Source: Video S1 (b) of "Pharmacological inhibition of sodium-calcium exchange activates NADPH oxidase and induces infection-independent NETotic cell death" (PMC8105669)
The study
The authors isolate neutrophils from the blood of healthy volunteers and test whether amiloride and its derivatives affect the release of neutrophil extracellular traps, and whether ion transport across the cell membrane is involved.

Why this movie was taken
To follow intracellular ions in living neutrophils after adding the amiloride derivative EIPA (75 µM, added at time 0). Cells were loaded with Fura Red AM (calcium) and CoroNa Green AM (sodium); this file shows the sodium channel. Green is CoroNa Green, brighter when intracellular sodium is higher; blue is Hoechst 33342 in the nuclei. Single panel, one image every 20 s, printed clock in min:s from 00:00 to 08:40. Scale bar 10 µm.

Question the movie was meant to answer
Does intracellular sodium signal change after the drug is added, and if so when, in which direction and in which cells?

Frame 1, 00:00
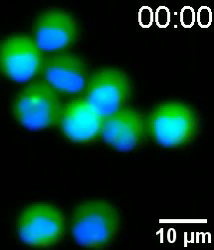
Ten human neutrophils sit at rest, probably just as EIPA reaches them, so this frame serves as the sodium baseline. A neutrophil normally keeps cytosolic sodium near 12 mM against about 140 mM outside (a value from mouse neutrophil work, PMC7506047) because Na⁺/K⁺-ATPase pumps it out. The steep inward gradient then powers exchangers such as NHE1, which brings in sodium to expel protons, including those produced by the oxidative burst. EIPA blocks NHE1, so the simplest prediction is less sodium entry and a more acidic cytosol. At 75 µM, however, it may also hit other transporters or damage membranes, so a rise is possible too.

The cells are rounded, about 9 µm across, with no obvious protrusions. Hoechst marks compact nuclei, several of them notched, bilobed or elongated as expected for neutrophils, and no DNA is spreading out of any cell, so there is no sign of NET release. CoroNa Green fills every cell, showing that each took up and retained the dye. Its brightness differs more than twofold: three cells stand out, two of them so bright that they saturate, while several neighbours are dim, one with a small bright spot over its nucleus. Because this dye is read at one wavelength, that spread may reflect loading or thickness as much as sodium; each cell is best compared with its own start. All nuclei lie toward the same side, more likely a channel offset than shared polarity.

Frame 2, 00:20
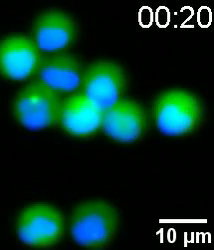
The neutrophils show no clear sodium response 20 s after EIPA. CoroNa Green keeps much the same ranking from cell to cell, and the small differences in the cells that moved are too slight to separate from a change in orientation. That fits resting physiology: in heart muscle cells NHE1 is nearly idle at normal cytosolic pH, so blocking it is not expected to shift sodium much while the pump works (PMC8683707). A large drug-induced leak, by contrast, has not yet appeared.

What changes is how some cells sit. Four neighbours on one side of the cluster shift roughly the same way, the isolated bright cell by about 2.5 µm, while the bottom pair, the topmost cell and the cell with the bright spot hardly move, which rules out simple stage drift. Crawling neutrophils can reach this speed, but these stay round without a leading edge, so fluid probably nudged loosely attached cells. The isolated cell's notched nucleus presents a slightly different outline, so the cell has probably rolled a little. Hoechst-stained DNA remains compact.

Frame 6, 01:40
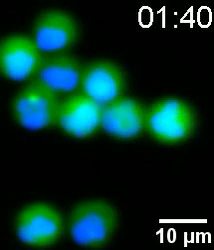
The neutrophils still show no coordinated sodium response at 1 min 40 s after EIPA. CoroNa Green keeps much the same ranking, and the bottom pair, which barely moved, look unchanged, so a large leak has not opened in them. A few cells have dimmed by roughly 5–10%, but turning, focus or bleaching could explain that.

The isolated cell mainly wobbles until 01:20, then moves about 2.5 µm toward its neighbour in 20 s. Its nucleus changes aspect, with the notch now facing away from the cluster, so a lobed nucleus has probably turned with the rolling cell rather than remodelled. The two nearest cluster cells shift slightly the opposite way, which weakens my earlier suggestion of a common fluid push. Loose tethering, local currents or weak motility remain possible; none of these cells forms a clear leading edge. Hoechst-stained DNA stays compact, with no NET release, and the spot over one nucleus persists, possibly dye held in a compartment.

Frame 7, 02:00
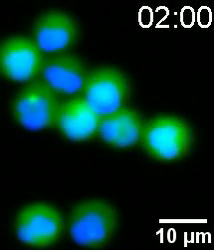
The neutrophils still show no coordinated sodium response at 2 min after EIPA. CoroNa Green keeps nearly the same order of brightness, and the stationary bottom pair, the fairest comparison, look unchanged. Any effect of NHE1 block on sodium is therefore small or slow so far, and the cells give no sign of a large membrane leak.

What changes again is attachment. The isolated cell moves nearly 4 µm in 20 s and its two nearest neighbours about 1.3 and 2 µm, all in much the same direction, while the bright cell beside them moves less and the anchored cells stay put. This graded shift of still-round cells revives the idea of a common fluid push on loosely attached neutrophils, which I discounted too readily at 01:40; weak adhesion between neighbours may let them swing together. A wider cytoplasmic crescent in one mover and a tilted nucleus in another probably reflect rolling, not sodium entry. Hoechst-stained DNA stays compact.

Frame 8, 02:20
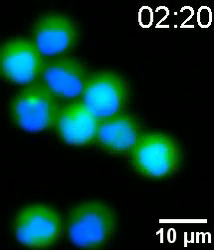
Most neutrophils still hold their sodium signal nearly steady at 2 min 20 s: CoroNa Green falls only 1–4% in most cells, so neither a large drop from NHE1 block nor a leak is evident. The dim cell beside the moving one loses about 12%, but it is also turning. A first nuclear change may be starting: Hoechst-stained nuclei look slightly broader or brighter in nine of the ten cells, including the bottom pair, a sign to follow rather than a firm result.

The loosest cell is again the active one. It travels about 4.5 µm in 20 s while its nearest neighbour moves only about 1 µm. It stays roughly one cell diameter from that neighbour and swings around it until their rims nearly meet, so a sticky contact or thin tether may act as the pivot, though none is visible. The speed is within reach of a fast-crawling neutrophil, but the cell remains round with no leading edge, so passive movement on weak adhesion still seems likelier. The other cells, even the bottom pair, shift slightly, so some field drift is probably included. The pivot cell's nuclear cleft becomes less distinct, probably through turning or focus. No DNA spreads outside any cell.

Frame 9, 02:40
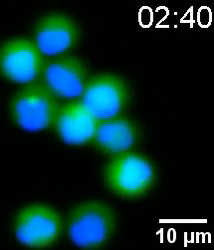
The neutrophils now begin to lose sodium signal together. CoroNa Green falls 3–9% in 20 s in nine of the ten cells, including both anchored members of the bottom pair, which did not move; the elongated-nucleus cell is nearly flat. A step shared by still and moving cells is not rolling. Less sodium entry with the Na⁺/K⁺ pump still running could do this, but so could dye loss or another drug effect on the dye. Nuclei change at the same moment: Hoechst-stained outlines broaden in nearly every cell, so swelling, chromatin loosening or stronger staining has begun, without any DNA outside a cell.

The loosest cell swings further around its neighbour, travelling about 6.5 µm in 20 s, its fastest step so far, yet it stays roughly 9 µm centre to centre from a neighbour that shifts under 1 µm. That near-constant distance strengthens the idea of a sticky contact or tether acting as a pivot, though none is resolved. The cell stays round with no leading edge, so passive movement still seems likelier. Its nucleus has probably rolled; if the channels were captured in sequence, fast motion would also displace it from the cytoplasm.

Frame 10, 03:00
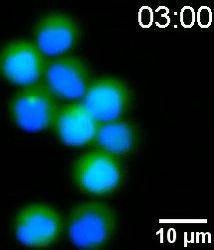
The neutrophils keep losing sodium signal, now in all ten cells. CoroNa Green drops a further 2–7% in most of them and about 12% in the pivot cell; the bottom pair, which hardly move, fall by about 5% each. Rolling cannot explain a fall in cells that stay put. A sodium decline after transporter block is possible, as is loss or quenching of the dye. Hoechst-stained nuclei broaden again in nearly every cell, keeping pace with the fall, so nucleus and dye probably answer to the same drug action. No cell shows a sodium surge or spreading DNA.

The loosest neutrophil keeps swinging around its neighbour, covering another 6.5–7 µm in 20 s with no sign of slowing. It now lies between the cluster and the bottom pair, still about 8–9 µm from the pivot cell, which moves less than 1 µm. Two large steps at nearly constant radius make a sticky contact or unseen tether more convincing, though weak flow or active motility could still supply the force. The cell remains round, with no leading edge. Its nucleus loses the side lobe visible at 02:40, probably because it has rolled again.

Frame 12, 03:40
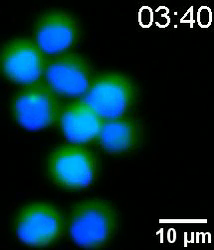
The sodium signal keeps sliding in every neutrophil, bright and dim alike. Between 03:00 and 03:40 CoroNa Green falls by 5–14% per cell, leaving most at about three-quarters of their starting level; both bottom cells lose 8–9%. The spot over one nucleus fades in proportion to the cell around it, so the dye there follows the same change. NHE1 block with the Na⁺/K⁺ pump still running could lower sodium this way, though loss of dye would look similar. A sodium surge is not seen. Nuclei continue to broaden in most cells while the cells keep their diameter, so this is not whole-cell swelling.

The loosest neutrophil slows, moving roughly 4 µm and then 2 µm in successive 20 s steps. Its distance from the dim pivot cell grows to about 11 µm, while it settles about 9.5 µm from the bright cluster cell, so the single fixed tether I favoured now looks less likely; it may be exchanging weak contacts along the cluster. Two cluster cells shift about 1.5 µm a different way, which argues against one uniform push. Its nuclear lobe changes sides, consistent with rolling. No DNA spreads outside any cell.

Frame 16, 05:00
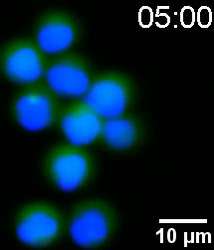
The neutrophils' sodium signal keeps falling in all ten cells. CoroNa Green drops another 15–24% between 03:40 and 05:00, in both members of the bottom pair as much as in the cluster, and now stands at about 50–70% of each cell's start. These cells barely move, so rolling or defocus is a poor explanation. Bleaching is a poor main cause too: in the study's vehicle-treated neutrophils, filmed at the same interval, the signal is down by only about a tenth at this time, provided the light dose was the same. Lower sodium through transporter block with pumping intact fits, but NHE1 is nearly idle in resting heart cells (PMC8683707), and CoroNa is known to leak out of cells (PMC5045488), so drug-induced dye loss or a pH effect remains open. A large sodium leak looks unlikely.

Nuclei are still broadening, more slowly than at the onset, and their lobes look smoother; no DNA leaves any cell. The loosest neutrophil has nearly settled, ending within 1 µm of its 03:40 position, probably held by a firmer contact. Its nuclear lobe swings round by 04:00 and then stays put, so rolling has largely stopped too.

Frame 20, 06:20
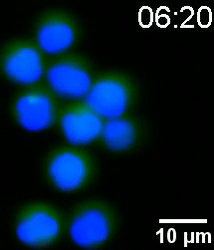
The neutrophils keep losing sodium signal, with no sudden step in any cell and only a slight slowing. CoroNa Green falls another 13–24% between 05:00 and 06:20, in dim cells as well as bright ones and in both of the bottom pair. Continued pumping against reduced sodium entry could give such a slide, as could drug-promoted dye loss; bleaching alone is a weak candidate because vehicle-treated cells in the same study barely dim over these minutes. The absence of a surge in any cell argues against abrupt sodium entry, not for a particular cause of the decline.

The loosest neutrophil turns almost in place: its nucleus loses its tapered lobe by 05:40 and then stays rounder, with only about 0.5 µm of net movement. I was therefore too quick to say its rolling had largely stopped. Rotation is not the whole story, though, because this nucleus and most others have become broader and smoother since 02:00. In NET formation chromatin also expands and blurs the lobes, but after PMA that begins at about an hour (PMC6138659) and here no DNA leaves a cell, so osmotic swelling, early decondensation or stronger Hoechst staining are all possible.

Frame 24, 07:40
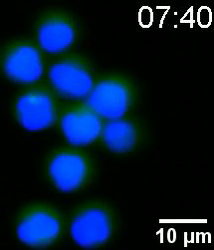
The neutrophils still lose sodium signal between 06:20 and 07:40, but more slowly: CoroNa Green falls 8–18% per cell, roughly two-thirds of the earlier rate, without a step or recovery. Cells that began bright have lost the larger share, so the spread between cells narrows. A slide that levels off fits sodium approaching a new, lower balance between entry and pumping, but it would also fit a dye pool that is draining or a signal nearing its floor; vehicle-treated cells dim far less, so bleaching is not an equal alternative. Each cell still holds dye and none swells visibly, so there is no sign of membrane rupture.

The cells are now nearly anchored. The loosest one moves less than 0.5 µm, yet its round nucleus becomes flat on one side and tapered on the other by 07:20, which points to slow turning on top of the broader nuclear outline. The elongated nucleus in the cluster also tilts slightly, probably as that cell pivots. Nuclei are only a little larger than at 06:20, so their expansion has nearly stopped, with no NET release.

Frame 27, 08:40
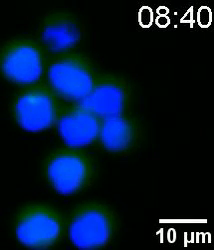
Individual neutrophils now lose CoroNa Green abruptly, a clear break from the slow shared decline, which has almost levelled off in the others. Little changes at 08:00; by 08:20 the topmost cell and the upper bright cluster cell have lost about 60% of their remaining signal, and by 08:40 the lower bright cluster cell loses about a third. Bleaching or field-wide defocus cannot explain this, because the bottom pair and the loosest cell keep their signal.

A sudden sodium fall is one reading, but the pump would probably need longer. More likely these membranes became permeable and the small dye escaped: in the paired recording of the same cells, the calcium dye Fura Red drops steeply in the same three cells, already by 08:00 in the upper bright one. Sodium could then be rising while its reporter disappears. Cytotoxicity from 75 µM EIPA is a plausible cause; in cancer spheroids EIPA kills cells independently of NHE1, though over days (PMC7118118). No permeability marker tests it here.

The topmost nucleus also turns dim and patchy by 08:40, without DNA spreading outside the cell, which suggests nuclear damage or Hoechst loss, although local defocus or lobe rotation could contribute. The upper bright cell's nucleus becomes somewhat smaller and angular as it shifts. This looks more like early cell injury than NET release.

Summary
Resting neutrophils keep cytosolic sodium low with Na⁺/K⁺-ATPase, while exchangers such as NHE1 let sodium in to expel protons. EIPA blocks NHE1, although 75 µM may affect other targets. Here the sodium signal of ten round neutrophils stayed nearly steady until about 02:20. CoroNa Green then fell in all ten cells, moving or still, bright or dim, to about 75% of start by 03:40, 60% by 05:00 and 45% by 08:00, with the fall slowing after 06:20. Topmost and upper bright cluster cells then lost signal abruptly by 08:20, and the lower bright cell by 08:40. The topmost nucleus became dim and patchy. No cell showed a sodium surge.

From 02:20–02:40, just as the signal began to fall, nearly all Hoechst-stained nuclei grew broader and smoother, while the cells kept their diameter. No DNA spread outside any cell, so NET release was not seen. One loosely attached cell swung around the cluster, fastest at 02:40–03:00, and had nearly settled by about 04:00.

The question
Yes for the signal, not yet for sodium itself. After EIPA the sodium signal falls, starting at about 02:20–02:40, in every cell. Bleaching is not the main cause: in the study's vehicle-treated neutrophils the signal falls only about 13% by 08:40, against well over half here, if both were lit alike. The related drug MIA gives a similar fall from about the same time, and ionomycin gives a rise, so the dye can report both directions. Lower sodium fits the slow phase, but NHE1 is nearly idle in resting heart cells (PMC8683707) and CoroNa can leak from cells (PMC5045488), so drug-driven dye loss or a pH effect is not excluded. The late drops in three cells are better read as dye escape, which could even hide a sodium rise. The movie has no pre-drug period or sodium calibration.

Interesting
1. Nuclei enlarge and lose shape detail within about a minute of the sodium signal starting to fall: the elongated nucleus widens from about 4.5 to 6 µm and most nuclear outlines grow by roughly 40–60%. MIA-treated nuclei do the same from 02:00–03:00, whereas vehicle-treated nuclei grow only about a tenth and keep their lobes, so this is a drug effect. It could mean osmotic swelling or early chromatin decondensation; real swelling is only moderately certain, because the Hoechst signal is saturated and stronger staining would also widen the outline. Unsaturated three-dimensional imaging with a nuclear-envelope marker would test it.

2. Three neutrophils lose dye signal at different moments, one with a patchy nucleus. Fura Red, the calcium dye in the same cells, falls sharply in the same three, so staggered membrane failure from drug toxicity is now fairly likely. An impermeant DNA dye, a sodium-insensitive cytosolic dye and a dose series, filmed for longer, would confirm it.

3. Fura Red also dips as CoroNa Green starts to fall, then nearly levels off after 03:40 in most cells while CoroNa keeps sliding. A fall in Fura Red reports higher calcium, so calcium may rise as sodium falls, or both dyes may share a brief drug effect at first; the later slide seems particular to CoroNa. A ratiometric calcium dye and a sodium calibration would separate these.

4. One neutrophil travels around the cluster without a leading edge, keeping about 9 µm from neighbours before settling. Weak, exchangeable adhesions moved by fluid are plausible, but confidence is low. Tracer beads, integrin-blocking antibody and actin inhibition would separate this from motility.

